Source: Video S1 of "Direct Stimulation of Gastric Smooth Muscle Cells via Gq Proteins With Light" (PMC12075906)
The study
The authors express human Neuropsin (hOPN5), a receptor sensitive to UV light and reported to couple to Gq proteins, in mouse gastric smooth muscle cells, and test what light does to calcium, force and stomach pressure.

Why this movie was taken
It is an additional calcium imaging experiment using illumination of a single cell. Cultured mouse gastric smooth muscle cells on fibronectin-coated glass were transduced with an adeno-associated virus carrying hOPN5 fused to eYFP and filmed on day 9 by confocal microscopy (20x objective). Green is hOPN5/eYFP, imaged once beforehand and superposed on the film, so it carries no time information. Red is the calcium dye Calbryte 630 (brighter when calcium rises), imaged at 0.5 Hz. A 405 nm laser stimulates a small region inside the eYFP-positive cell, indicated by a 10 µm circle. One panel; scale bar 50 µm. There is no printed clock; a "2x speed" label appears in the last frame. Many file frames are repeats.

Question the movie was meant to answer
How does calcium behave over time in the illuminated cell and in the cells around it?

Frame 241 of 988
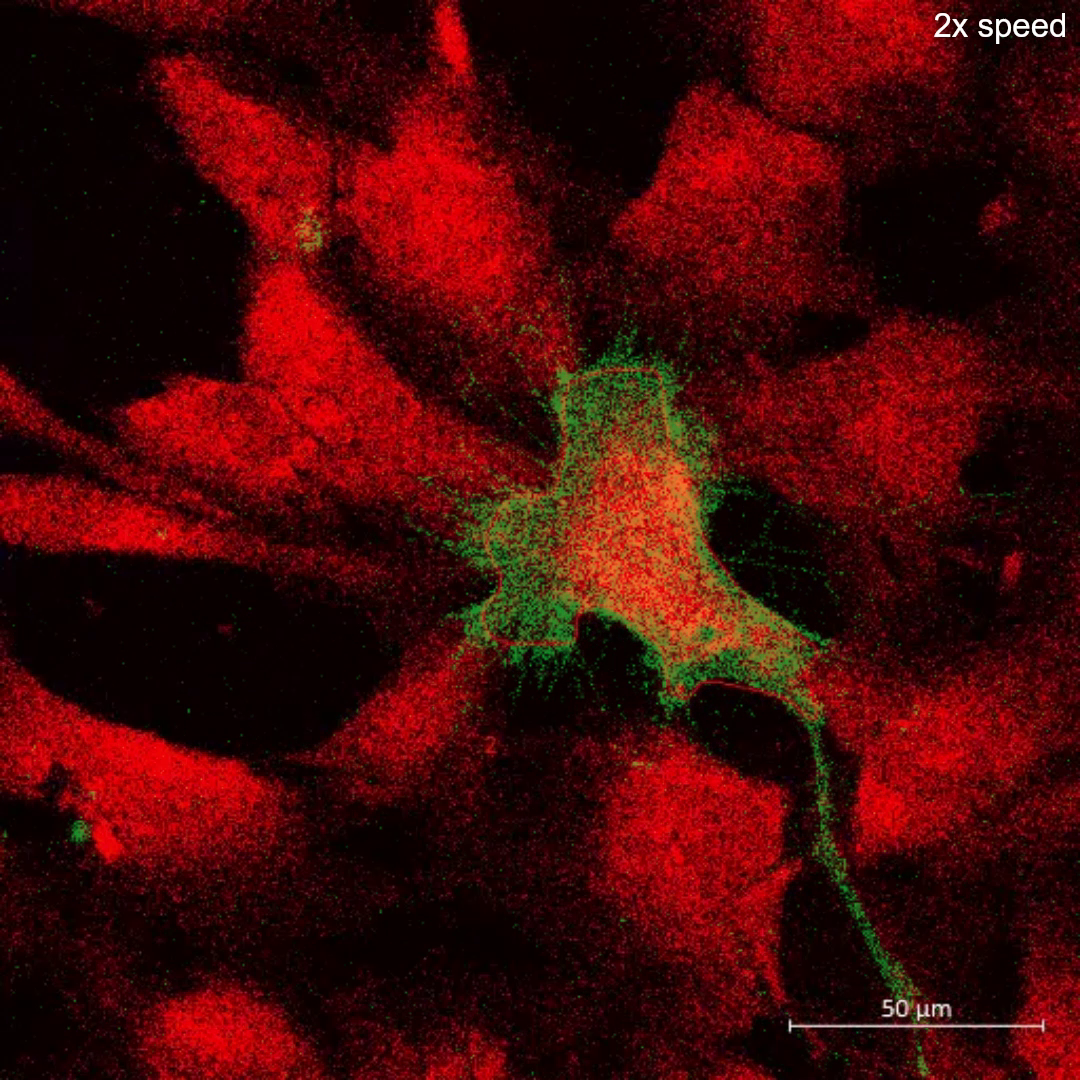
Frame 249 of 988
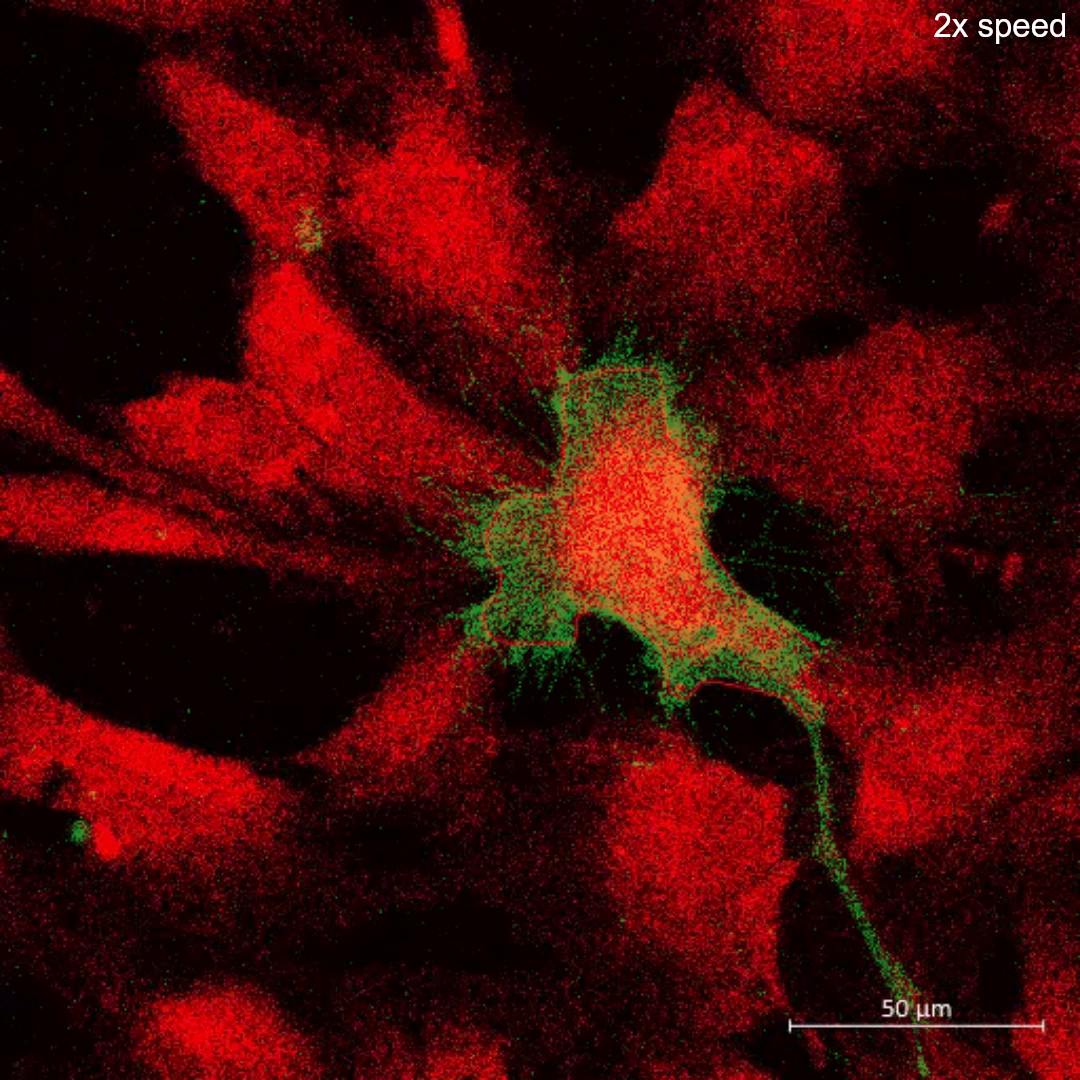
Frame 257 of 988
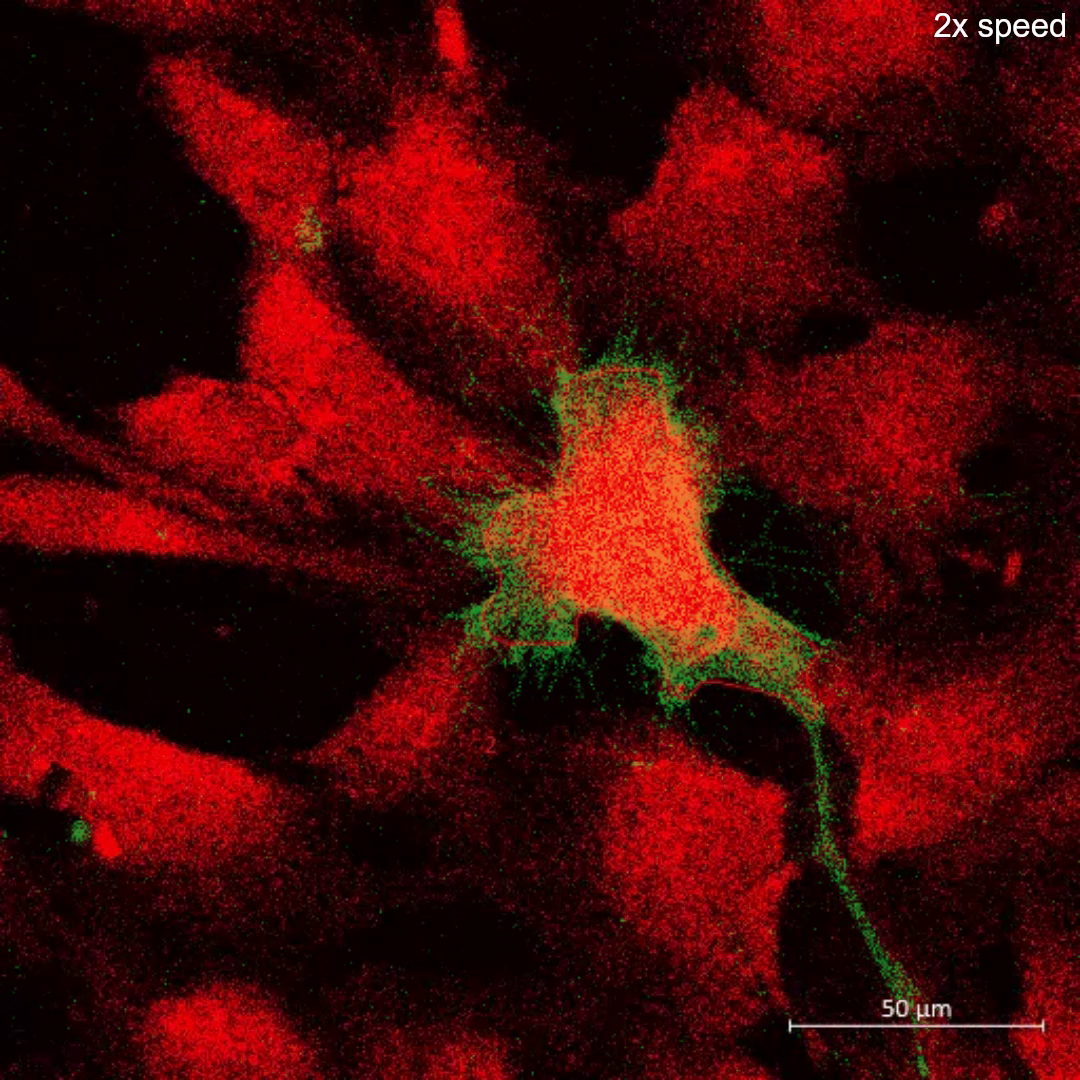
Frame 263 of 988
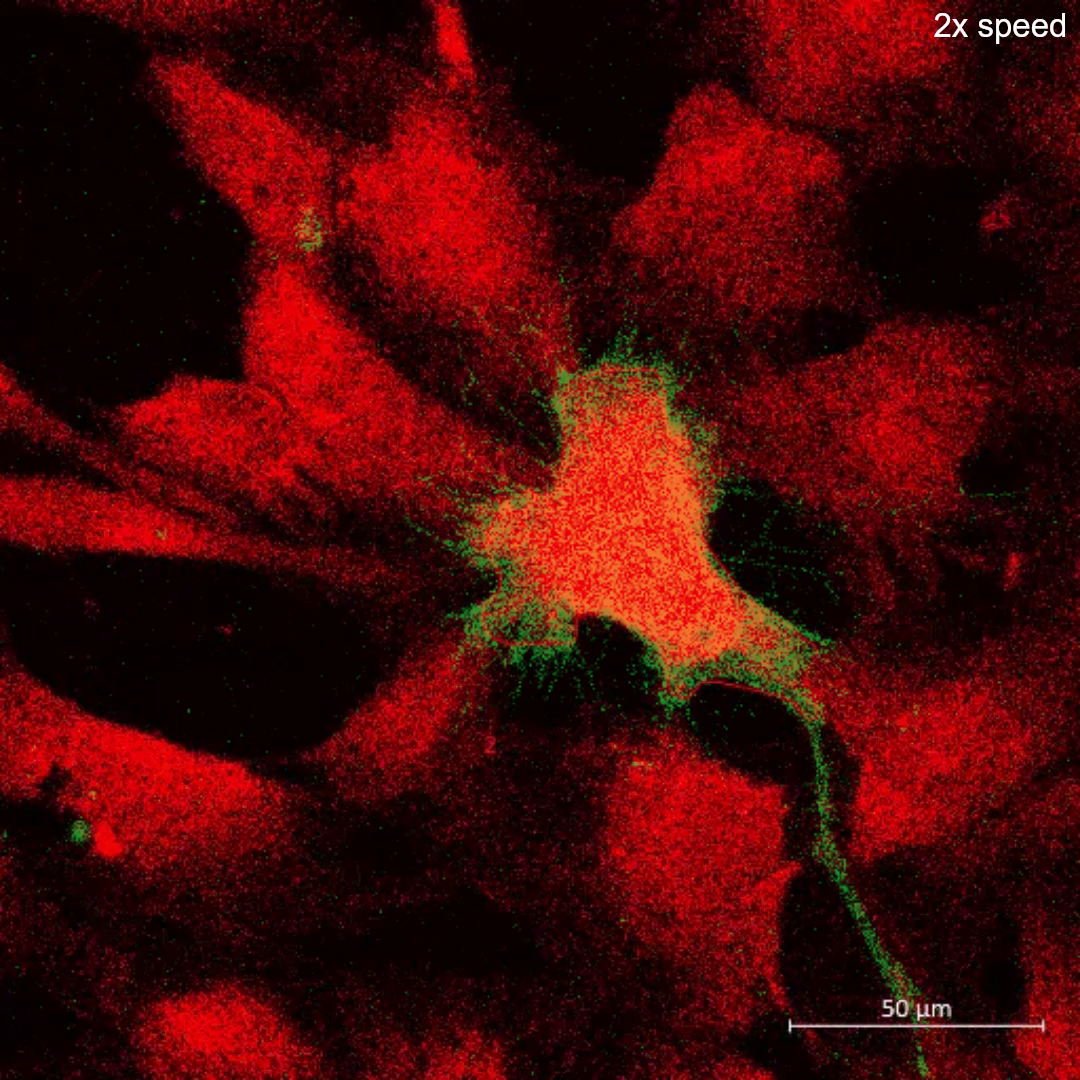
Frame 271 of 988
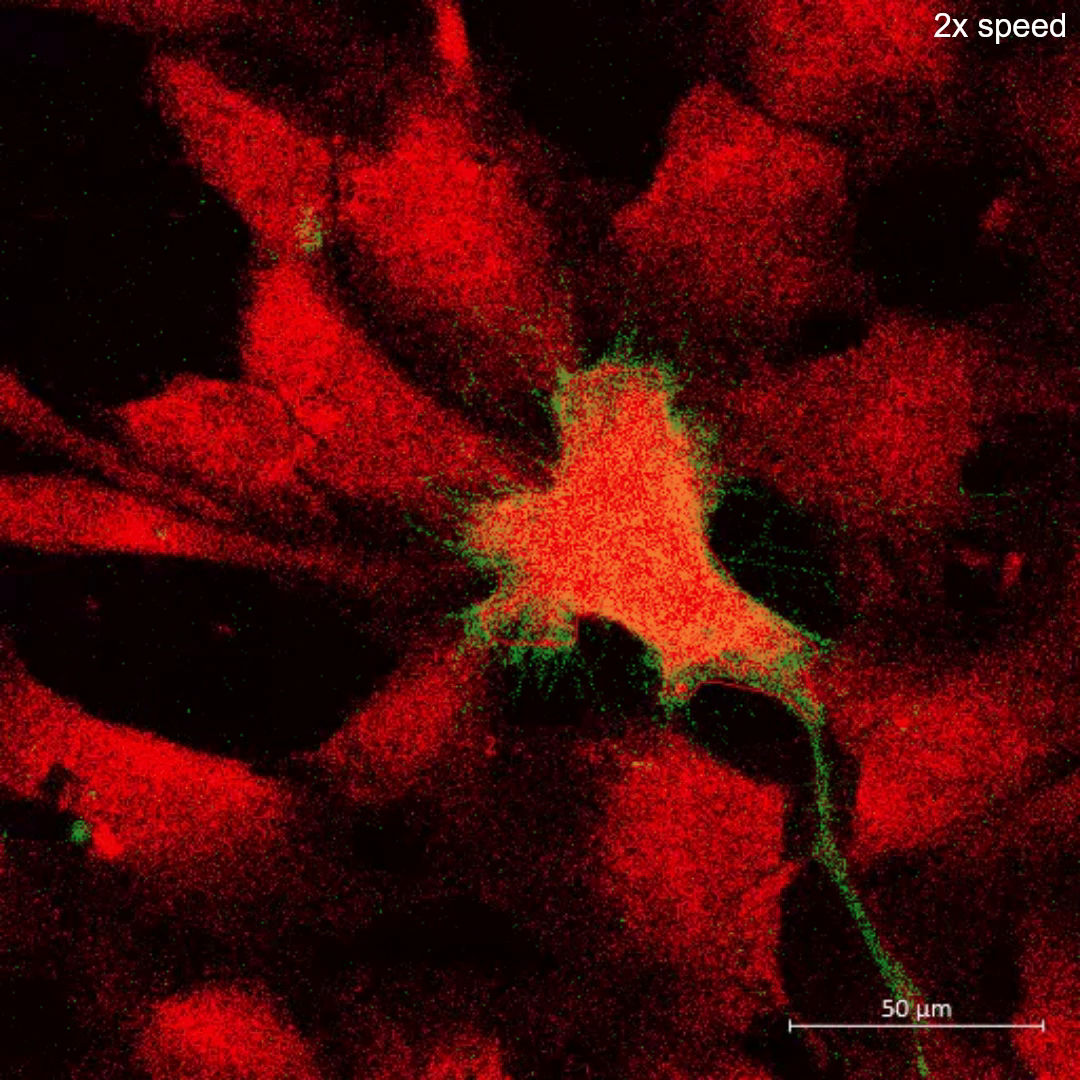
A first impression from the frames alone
A near-saturating whole-cell calcium rise stays private to the lit cell. Seen: after one spot, Calbryte 630 fills nearly the whole hOPN5 cell and stays high for more than a minute, while adjoining cells show no sustained rise or wave (within about 2-3% in the notes). Known: smooth muscle cells can couple through gap junctions or released ATP. Inference: in this culture, coupling is absent, closed or below the calcium-release threshold. High calcium could itself close gap junctions. Apparent contacts may also be mere overlaps. It matters because it suggests single-cell stimulation without visible recruitment of neighbours, but this is one cell and one flash.

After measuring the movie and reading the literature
Calcium rise stays inside the lit muscle cell
When one light-sensitive stomach muscle cell in a dish was lit once, its calcium rose for about a minute while none of the 8 cells beside it showed a clear response, which the authors already report as the point of this movie.

What the film cannot test comes first: whether the cells are coupled, whether these neighbours can answer a messenger, and whether another lit cell would behave alike. It shows one lit cell and one flash, and the paper has no other movie.

Within that limit the observation holds. A gastric smooth muscle cell carrying the light-sensitive receptor hOPN5 was lit in a small spot. After repeats are removed there are 120 images from frame 91, 2 s apart, without drift. Calcium rises first at the spot, reaches the right arm by 14 s and the thin process by 38 s, and peaks over the cell at +82% about 20 s after light. The main body is above half-peak for about a minute.

Eight of eight neighbours lying within 3 um show no rise after light above their own fluctuations: -0.39 to +0.13% for the whole cell, and in 8 of 8 edge strips too, though the strips are noisy, with errors of 0.7-2.6%. Not every number is tidy. Cell J follows the lit cell's time course at +0.67 +/- 0.26%, a small patch of cell D reached about +0.9%, and cells A and C dip slightly. These are under 1% and of both signs, so a trace of leak cannot be ruled out. One of five more distant cells rises late by 8%, starting about 110 s after light; nothing ties it to the flash.

"Near-saturating" belongs to the display. The soma was already near its ceiling before light, so the film cannot say how close the dye or store came to its limit. The brightest neighbours may also be under-read; five dimmer ones are flat.

The reader's inference, that coupling is absent, closed or below threshold, lists the possibilities without choosing. I favour the plain form, too little signal crossing to trigger release, at about 75%. Closure by high calcium has no support here. A non-transduced trace from another dish responds to CPA, but that does not show these eight cells were competent.

The paper already says it. Its Results state that transients in single hOPN5 cells "were not exciting neighboring SMC (Video S1)", and its Discussion concludes that Gq activation stays in individual cells, unlike ChR2. Depolarisation does spread in gastric strips and carbenoxolone reduces it; touching one cell sends calcium onward in other cultures; vascular work attributes fast waves to voltage. No figure plots this movie.

The finding is sound, ordinary and published. What remains is a numerical bound and a caution about the display.

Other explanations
Rivals 1 and 2 are the two forms of the best reading; the film cannot separate them.
1. Few or no working junctions in this sparse culture: about 40%. For: gaps between cells. Against: nothing measured; no coupling test.
2. Junctions open, messenger below threshold: about 35%. For: ChR2 activation spreads in gastric strips and carbenoxolone reduces it. Against: untested in this culture.
3. High calcium closes junctions: about 5%. For: established knowledge that high calcium can uncouple. Against: neighbours show nothing even in the first seconds, but fast closure is not excluded.
4. Small or brief neighbour signal hidden by display compression, video coding or 2-s sampling: about 10%. For: A and C centres near the ceiling, edge strips noisy, J's small positive fit. Against: dimmer D, E, F, G, H are flat.
5. Neighbours unable to respond: about 10%. For: no agonist on film. Against: a representative non-transduced trace in another dish responds to CPA (Fig. 8B) and distant cell B rises on its own; neither tests the 8 neighbours.
Separate question: is B's late rise a relay from the lit cell? About 3%. Starts ~110 s late, ~50 um away, and the cells between (A, C) stay flat.

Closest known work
Nearest: PMC12075906 (opened, the source) states the same observation and inference from this same movie. Left over: only the numerical bound, the display-ceiling caution and cell B's unlinked late rise.
PMC8039938 (opened at keyword passages): gastric muscle with ChR2; activation spreads to non-expressing cells and carbenoxolone reduces it. Same muscle and group of tools; depolarisation, strips, opposite outcome.
PMC4036488 (opened at keyword passages): touching one HeLa or endothelial cell sends calcium to neighbours within seconds; its abstract uses the same assay on cultured umbilical smooth muscle. Different stimulus and cells; spread occurs.
PMC4978975 (opened at keyword passages): vascular muscle waves; with coupling set to zero in the model only the stimulated cell rises.
PMC8975936 (keyword passages): introduces hOPN5; no neighbour test found there. PMC9663387 (opened): commentary, no neighbour test. PMC6169741 (keyword passages): action potentials spread in arteries.

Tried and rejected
Drift: none. Repeats: collapsed to 120 acquisitions. Frames before 91 have a different rendering and were left out. Outlines of the lit cell and spot are visible in the averaged red channel, so neighbour pixels start 3 um outside the mask in a check (2 um in the rings of). A blind event search (z>5) found the lit cell, its edge and small specks only; it missed cell B, so it is not used as evidence of absence. My first injection test (added to averaged traces) was true by linearity; it was redone on pixels with a ceiling at 239, still assuming a linear display. Clipping at >=250 missed the compression; >=235 showed it. My first 13 ROIs placed two in what the watershed treats as one cell (C and C2) and are replaced by 13 segmented cells. My first draft said neighbour flatness in the first seconds argues against junction closure; that is now softened.

